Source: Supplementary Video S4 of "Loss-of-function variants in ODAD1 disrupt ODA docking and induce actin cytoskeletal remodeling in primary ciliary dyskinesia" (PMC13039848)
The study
The authors study people with primary ciliary dyskinesia, an inherited disorder of motile cilia, who carry variants in ODAD1. This gene encodes a part of the complex that docks outer dynein arms, the motors of ciliary beating, onto the ciliary axoneme. They examine patient airway cells, cultures and organoids.

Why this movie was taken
It belongs to a set of high-speed recordings of freshly collected nasal cells from a control (Video S1) and patients (S2–S9). This patient is homozygous for the ODAD1 variant c.705_706insGCAG. Cells were taken by nasal swab or brush, placed in M199 medium and filmed within 3 h at 37 °C. Mucus and adherent debris may be present. It is a single panel of label-free transmitted light (differential interference contrast, 60× oil objective), so grey levels report no marker. The methods state recording at 255 frames per second; no clock is printed, and whether the file keeps every recorded frame is not stated. Scale bar 20 µm.

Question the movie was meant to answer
What movement, if any, do the cilia on this patient's nasal cells show, and what are its pattern and frequency?

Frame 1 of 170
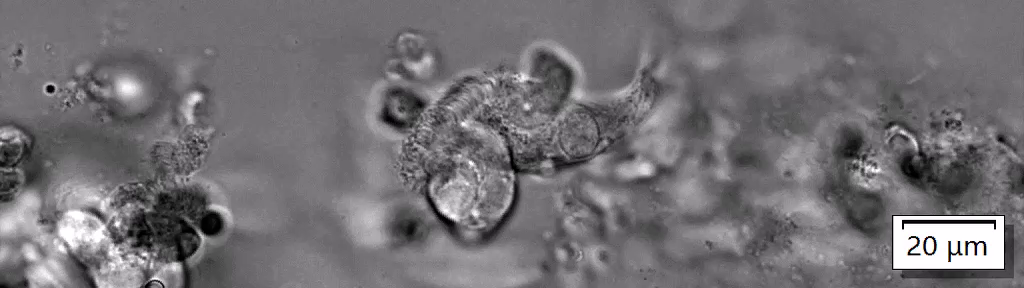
These are freshly detached nasal epithelial cells, a tissue whose multiciliated cells normally clear mucus by beating hundreds of apical cilia in coordinated waves. Each motile cilium is built on a 9+2 axoneme. Outer dynein arms, docked on the doublet microtubules by a complex that includes ODAD1, supply much of the power and set beat frequency, while inner arms mainly shape the bend. This patient's homozygous four-base insertion would shift the reading frame and probably removes functional ODAD1. In other ODAD1 patients outer arms are reduced or missing and most cilia are immotile, with a few beating stiffly; a truncated protein can leave a slow, near-normal beat (PMC8835943). The recording asks which applies here.

The central clump still holds recognisable epithelial cells: one has an intact nucleus about 9 µm across and a body that tapers to a blurred, fibrous end. That end could carry cilia, but columnar airway cells usually narrow toward their base, so it may be a basal tail. A finely striated border along the clump's convex side is more probably a ciliary surface, which would suggest that cilia are assembled, as expected if the defect lies in the motor rather than in ciliogenesis. Rounded cells and granular debris around them reflect brushing and mucus, and could load or hide cilia. A single frame cannot show beating, so motility remains open.

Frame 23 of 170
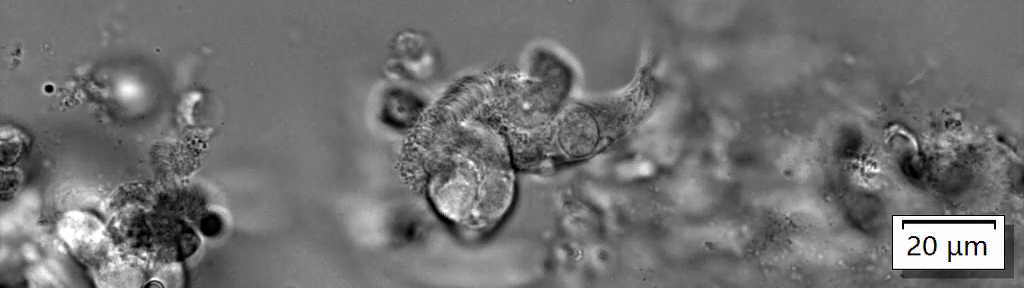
The cilia make no visible stroke over this interval, which favours a motor defect so far. At 255 frames per second 22 frame steps would last about 86 ms, roughly one cycle at a typical 10–15 Hz. The true interval is probably longer: a free speck near the left-hand cells jitters by about 0.2 µm per frame along each axis, too much for thermal motion in 4 ms if it is about half a micrometre wide, so the file probably skips recorded frames. Over this time the striated border of the central clump and the tapered end of the nucleated cell hold their shape. A smaller cell beside the left-hand clump carries another finely striated fringe, about 5 µm deep and probably ciliary, and its striations also stay in register. The sharpening of granules in that cell fits a small change of height or focus; it is not a bend or sweep.

Without docked outer arms, the remaining inner arms probably cannot drive a full bend. Mucus loading or damage from brushing could also stall cilia, though several separate surfaces being still makes purely local trapping less likely. A slow or low-amplitude flicker remains possible over so short a window.

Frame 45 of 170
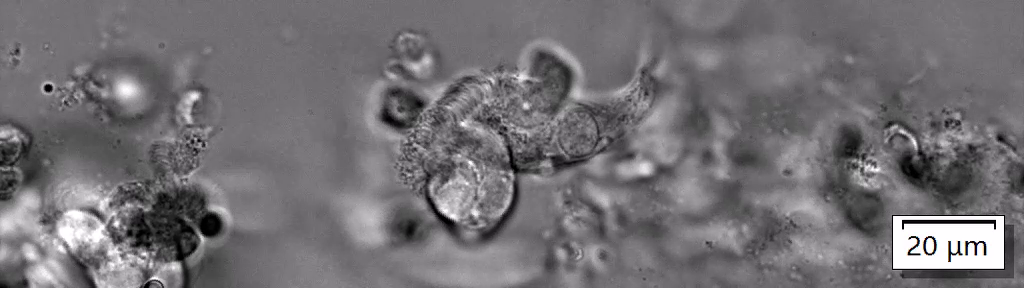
The cilia remain without a visible stroke, and this longer window strengthens the case for severely impaired motility. The 44 frame steps so far last at least 170 ms, and probably several times that, so healthy cilia at 10–15 Hz would have completed two cycles or more. The fringe on the small cell beside the left-hand clump keeps the same striations and tilt throughout the interval, not just at its ends, so a normal beat caught twice at the same phase is unlikely. The central clump's border also holds its pattern. The small cell and the specks beside its fringe shift together by about a quarter of a micrometre, away from the central clump; the specks are not swept past the fringe, so there is no sign of ciliary flow there. They are probably held in mucus with the cell.

Cilia held straight and still would fit axonemes whose inner arms cannot sustain bending without docked outer arms. The movie does not show the arms themselves, and loss of cell viability after brushing could look the same. A very small or infrequent flicker is still not excluded.

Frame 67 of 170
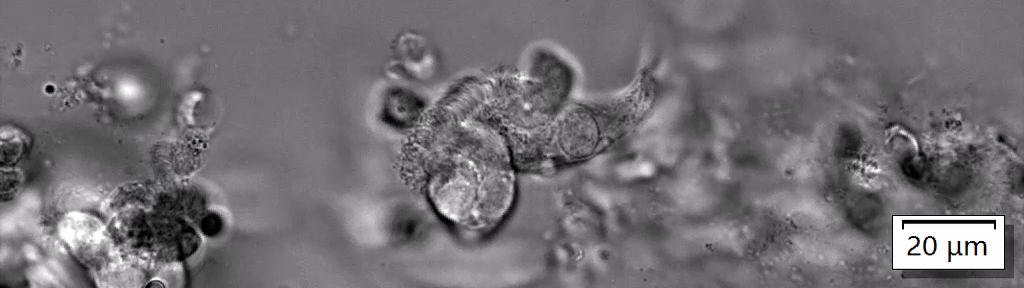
The cilia still show no beat. The record now spans at least 260 ms and probably longer, enough for three to four healthy cycles or more. The striations on the central clump's convex border and the fringe on the small cell beside the left-hand clump keep their pattern throughout, with no bend or recovery stroke passing along either surface.

The left-hand cells and the debris near them, including a round particle, move back toward the central clump by about 0.2 to 0.45 µm, roughly undoing the outward shift of the previous interval, while the central clump moves by no more than about 0.15 µm. A shared, slow sway with specks and cell moving together probably reflects loose attachment in slightly moving medium. Cilia-driven flow would more likely carry loose particles past their cells, and a stroke would bend the fringe relative to the cell body, which is not seen.

This remains consistent with axonemes too short of outer-arm force to bend, although cell injury could look similar and a fine or rare flicker could still be missed.

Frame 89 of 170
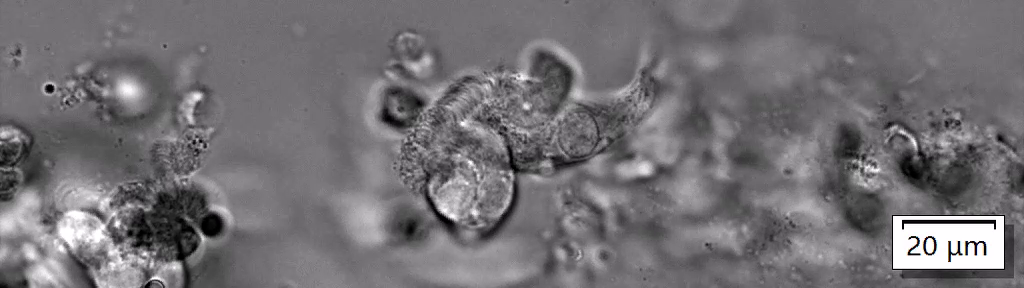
The cilia of the central clump still do not beat, and this interval adds a view from another angle. Where the clump's border curves round toward the rounded cells, its striations give way to a stippled patch, probably cilia pointing toward the viewer and seen near their tips. The dots there keep their neighbours and positions, with only faint contrast changes no larger than frame-to-frame flicker. Tips that swept or circled would reshuffle this pattern, so the patch argues against both a planar beat and the rotary motion known from some central-apparatus defects.

At least 345 ms have now passed, and probably longer, enough for a full cycle at only 3 Hz. A slow beat of visible amplitude is therefore also becoming unlikely, which suggests that the axonemes fail to start bending rather than merely cycling slowly, as expected if outer arms are absent. Loss of ATP in damaged cells could produce the same stillness, and sub-resolution twitching remains possible.

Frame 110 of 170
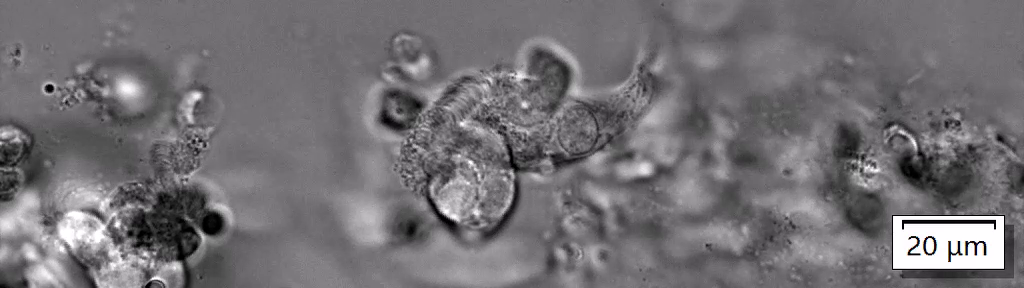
The central clump, still until now, begins to turn as one piece near the end of this interval, while its cilia show no stroke of their own. From about frame 106 to 110 it rotates by roughly 1.6°: the nucleus shifts about 0.7 µm and the tapered end about 1 µm, while the rounded cells outside the striated border move the opposite way. The striations near the pivot shift by only about a quarter of a micrometre and stay in register, so the border is carried rather than bent.

The right-hand debris and the left-hand fringed cell move by less than 0.1 µm over the same frames, so this is neither a stage shift nor a broad current. Sudden release of a mucus or cell contact, letting the clump swing, is probably the simplest cause; a local eddy or force from hidden cilia is possible. Actively beating cilia usually jostle a loosely attached cell back and forth, whereas this motion runs one way without oscillation.

At least 430 ms have passed, probably more, and the resolvable cilia remain immotile. Failed outer-arm docking is still the likeliest explanation given the genotype, but the cells' ATP supply cannot be judged from their preserved nuclear outline.

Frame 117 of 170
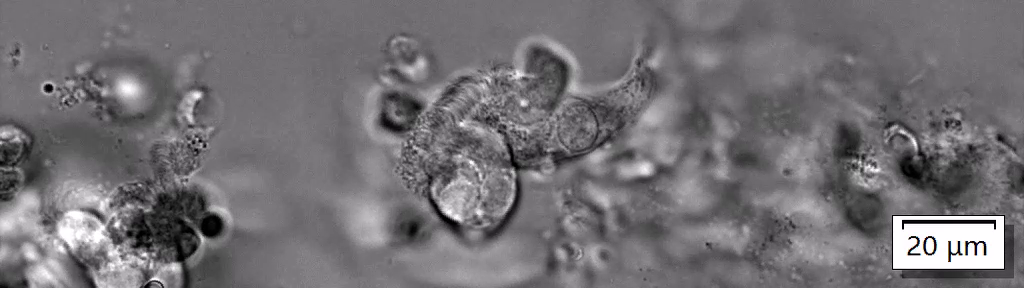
The clump goes on turning while its cilia stay motionless relative to the cells that bear them. It rotates a further 1.7° or so: the nucleus shifts about 0.6 µm and the tapered end about 1 µm, and the rounded cells outside the striated border swing the other way by 0.5 to 0.8 µm. The landmarks keep their spacing to within about a tenth of a micrometre, so the clump moves as a nearly rigid body rather than contracting or spreading. The striated border turns with it and keeps its pattern. The nucleus and nearby granules become slightly crisper and their texture changes as they move, which suggests that this part also tilts through focus.

The turn continues in one direction with no reversal, unlike the back-and-forth jostling expected from a beating surface, and it fits a clump relaxing after a contact gives way. Hidden cilia pushing weakly cannot be excluded.

The fringe beside the left-hand clump keeps its striations and tilt while its cell sways by about 0.2 µm. The interval lasts at least 27 ms and probably longer. It agrees with axonemes that generate no visible bend, probably because outer arms are not docked, but it cannot separate that from energy loss in injured cells.

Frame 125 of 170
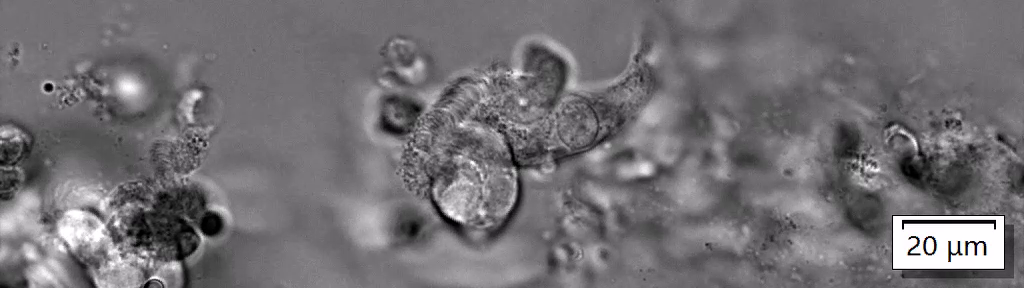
The clump is still turning, but more slowly, and no cilia make a visible stroke. It rotates by another 1.6°, carrying the nucleus about 0.5 µm and the tapered cell's body about 0.9 µm, with the rounded cells outside the striated border moving about 0.6 µm the other way. A steadily slackening, one-way turn fits relaxation of a stretched or freed attachment better than repeated ciliary pushes.

On the small cell beside the left-hand clump, the striations of the fringe keep their spacing and tilt from frame to frame, and the dark granules at the cell's far edge hold their arrangement. The cell shifts by about 0.3 µm early in the interval, and the specks a few micrometres from its fringe shift with it by a similar amount. Beating cilia would carry loose particles past the fringe instead, so the specks fit absent flow, probably because mucus holds them to the cell.

The record now spans at least 485 ms, probably longer, and still favours axonemes that cannot start a bend, probably for lack of docked outer arms. Injury-related energy loss remains unresolved, as does very fine or rare twitching.

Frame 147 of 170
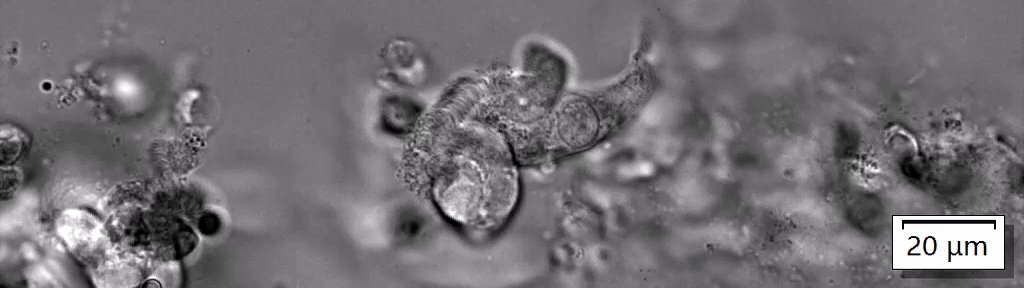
The central clump completes its turn and comes to rest, and the cilia remain without a stroke. It rotates about another 0.6° by frame 135, moving the nucleus roughly 0.3 µm, and then holds its new angle; the whole turn amounts to about 5.5°. The striated border has turned with the clump and still shows its pattern. A turn that slows and stops suggests that the clump has settled against a remaining attachment, rather than being driven continuously.

The left-hand cells sway passively as a separate group. The small fringed cell, the neighbouring clump and the round particles beside them shift by about 0.4 µm in the same direction, away from the central clump. The fringe travels with its cell and keeps its striations and tilt, so it is carried rather than bent. The nearby specks shift by the same amount as the cell and are not swept past the fringe as ciliary flow would do.

At least 570 ms have passed, and probably longer, equal to six to eight healthy cycles or more. Immotility from undocked outer arms still fits best, but energy loss in injured cells remains possible.

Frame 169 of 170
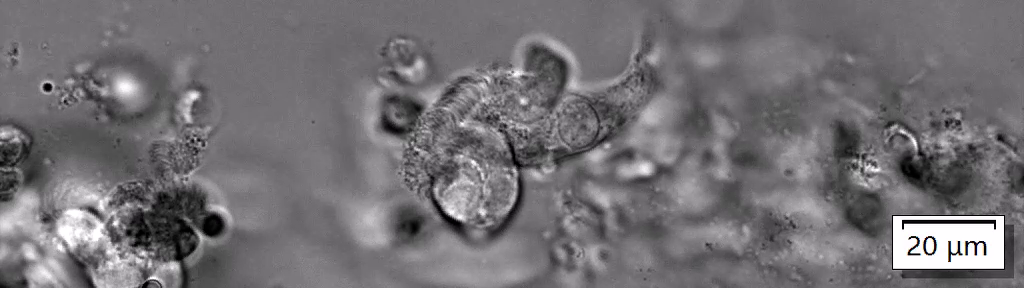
The cilia end the record without a visible stroke, so no beat frequency can be assigned to the fringes that can be resolved here. The movie spans at least 660 ms, or seven to ten healthy cycles, and probably longer. The central clump's border keeps its striations, and the small cell's fringe keeps its tilt.

The left-hand group now shifts slightly back toward the central clump. The round particle beside the clump moves most, by about 0.6 µm, while the fringed cell and its specks move about 0.25 µm together. This return continues the group's slow sway, so direction alone cannot exclude ciliary force. Loose attachment in slightly moving medium remains likelier, because the fringe does not bend, although cilia hidden in the clump could contribute. The central clump swings back by about 0.6° after its turn, a slight recoil that would suit an elastic attachment.

The stillness fits cilia that are assembled but lack enough outer-arm force to bend, as reported for most cilia in other ODAD1 patients. Arm loss itself is not visible, and injury or fine twitching cannot be excluded.

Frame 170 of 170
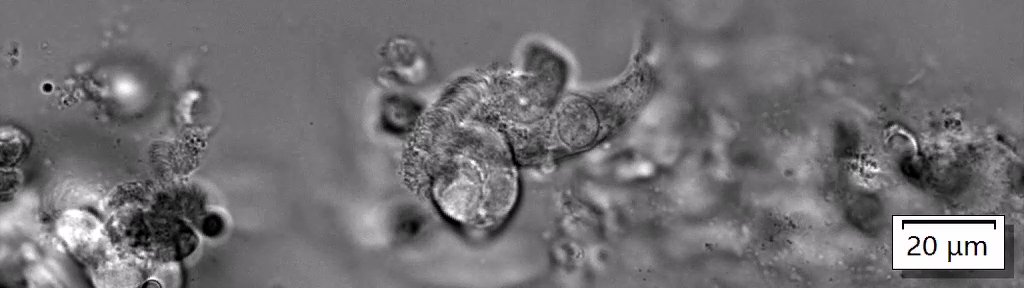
The cilia do not visibly change over this final frame step, which lasts about 4 ms if every frame was kept and probably several times longer. A healthy cilium in mid power stroke could move its tip by roughly a micrometre even in 4 ms, but the fringe on the small cell keeps its striations and tilt. The dark, bristly edge of the neighbouring clump, possibly another ciliary surface, also holds its outline, and the round particle beside it moves by little more than the tremor shared by the whole field.

One step this short adds almost nothing to the case for immotility, which rests on the preceding record. The working explanation is unchanged: cilia are probably assembled, but without ODAD1-dependent docking they lack the outer-arm force to beat. Neither the arms nor the cells' ATP supply can be seen here, so injury remains an alternative.

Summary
Nasal multiciliated cells clear mucus when axonemal dynein arms slide doublet microtubules and bend each cilium. ODAD1 belongs to the complex that docks the outer arms, the main power source; this homozygous frameshift probably removes functional protein.

Over 170 frames, probable ciliary fringes on the central clump and the small left-hand cell showed no stroke. If every frame was kept the record lasts about 0.66 s, seven to ten cycles at a healthy 10–15 Hz. It probably lasts a few seconds: a free speck jitters by about 0.2 µm per frame along each axis, too much for thermal motion in 4 ms, so frames were probably skipped. The study's own control cells beat visibly, at about 6 Hz if that file keeps its nominal rate.

The left-hand group, with its nearby specks, swayed to and fro by less than a micrometre. The central clump was nearly still until about frame 105, then turned by about 5.5° as a nearly rigid body, slowing to rest by about frame 135 and recoiling by about 0.6° by the end. The nucleus moved roughly 2 µm and the tapered cell about 3 µm, while the rounded cells opposite moved the other way. Debris to the right stayed still, so the stage did not shift. Release of a contact is likeliest; weak force from hidden cilia is possible.

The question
The movie answers this partly. The resolvable cilia show no visible beat, neither planar nor rotary, so no pattern or frequency can be assigned. The central border keeps its striations before, during and after the turn, and the left-hand fringe keeps its tilt throughout, whereas control cilia change shape continually. The result fits immotile cilia lacking outer arms, but arm loss is not visible. Rare beating, fine twitching, hidden cilia, and energy loss in injured cells remain possible. The few cells, short recording and uncertain frame rate limit generalisation.

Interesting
1. The central clump turns as a unit between about frames 106 and 135, fastest at the start, then recoils slightly. I am sure of the turn, unsure of its cause; its one-way, decelerating course suits relaxation of a mucus or cell contact. Longer recordings with tracer beads, before and after a dynein inhibitor, would test this.

2. Fringes look well populated and aligned, suggesting that ciliogenesis and perhaps shared orientation survive without beating. Confidence is moderate for cilia, low for orientation. Acetylated-tubulin and DNAH5 staining, with electron microscopy of basal feet and arms, would test both and show whether outer arms are absent.

3. A thin streak about 4 µm long near the right-hand debris is present throughout and keeps its place and angle. It could be a stuck bacterium, which would matter where clearance fails, or a shed cilium or fibre; its stillness is no evidence about beating. Confidence is low. Bacterial culture or DNA staining, with tubulin labelling, would distinguish these.

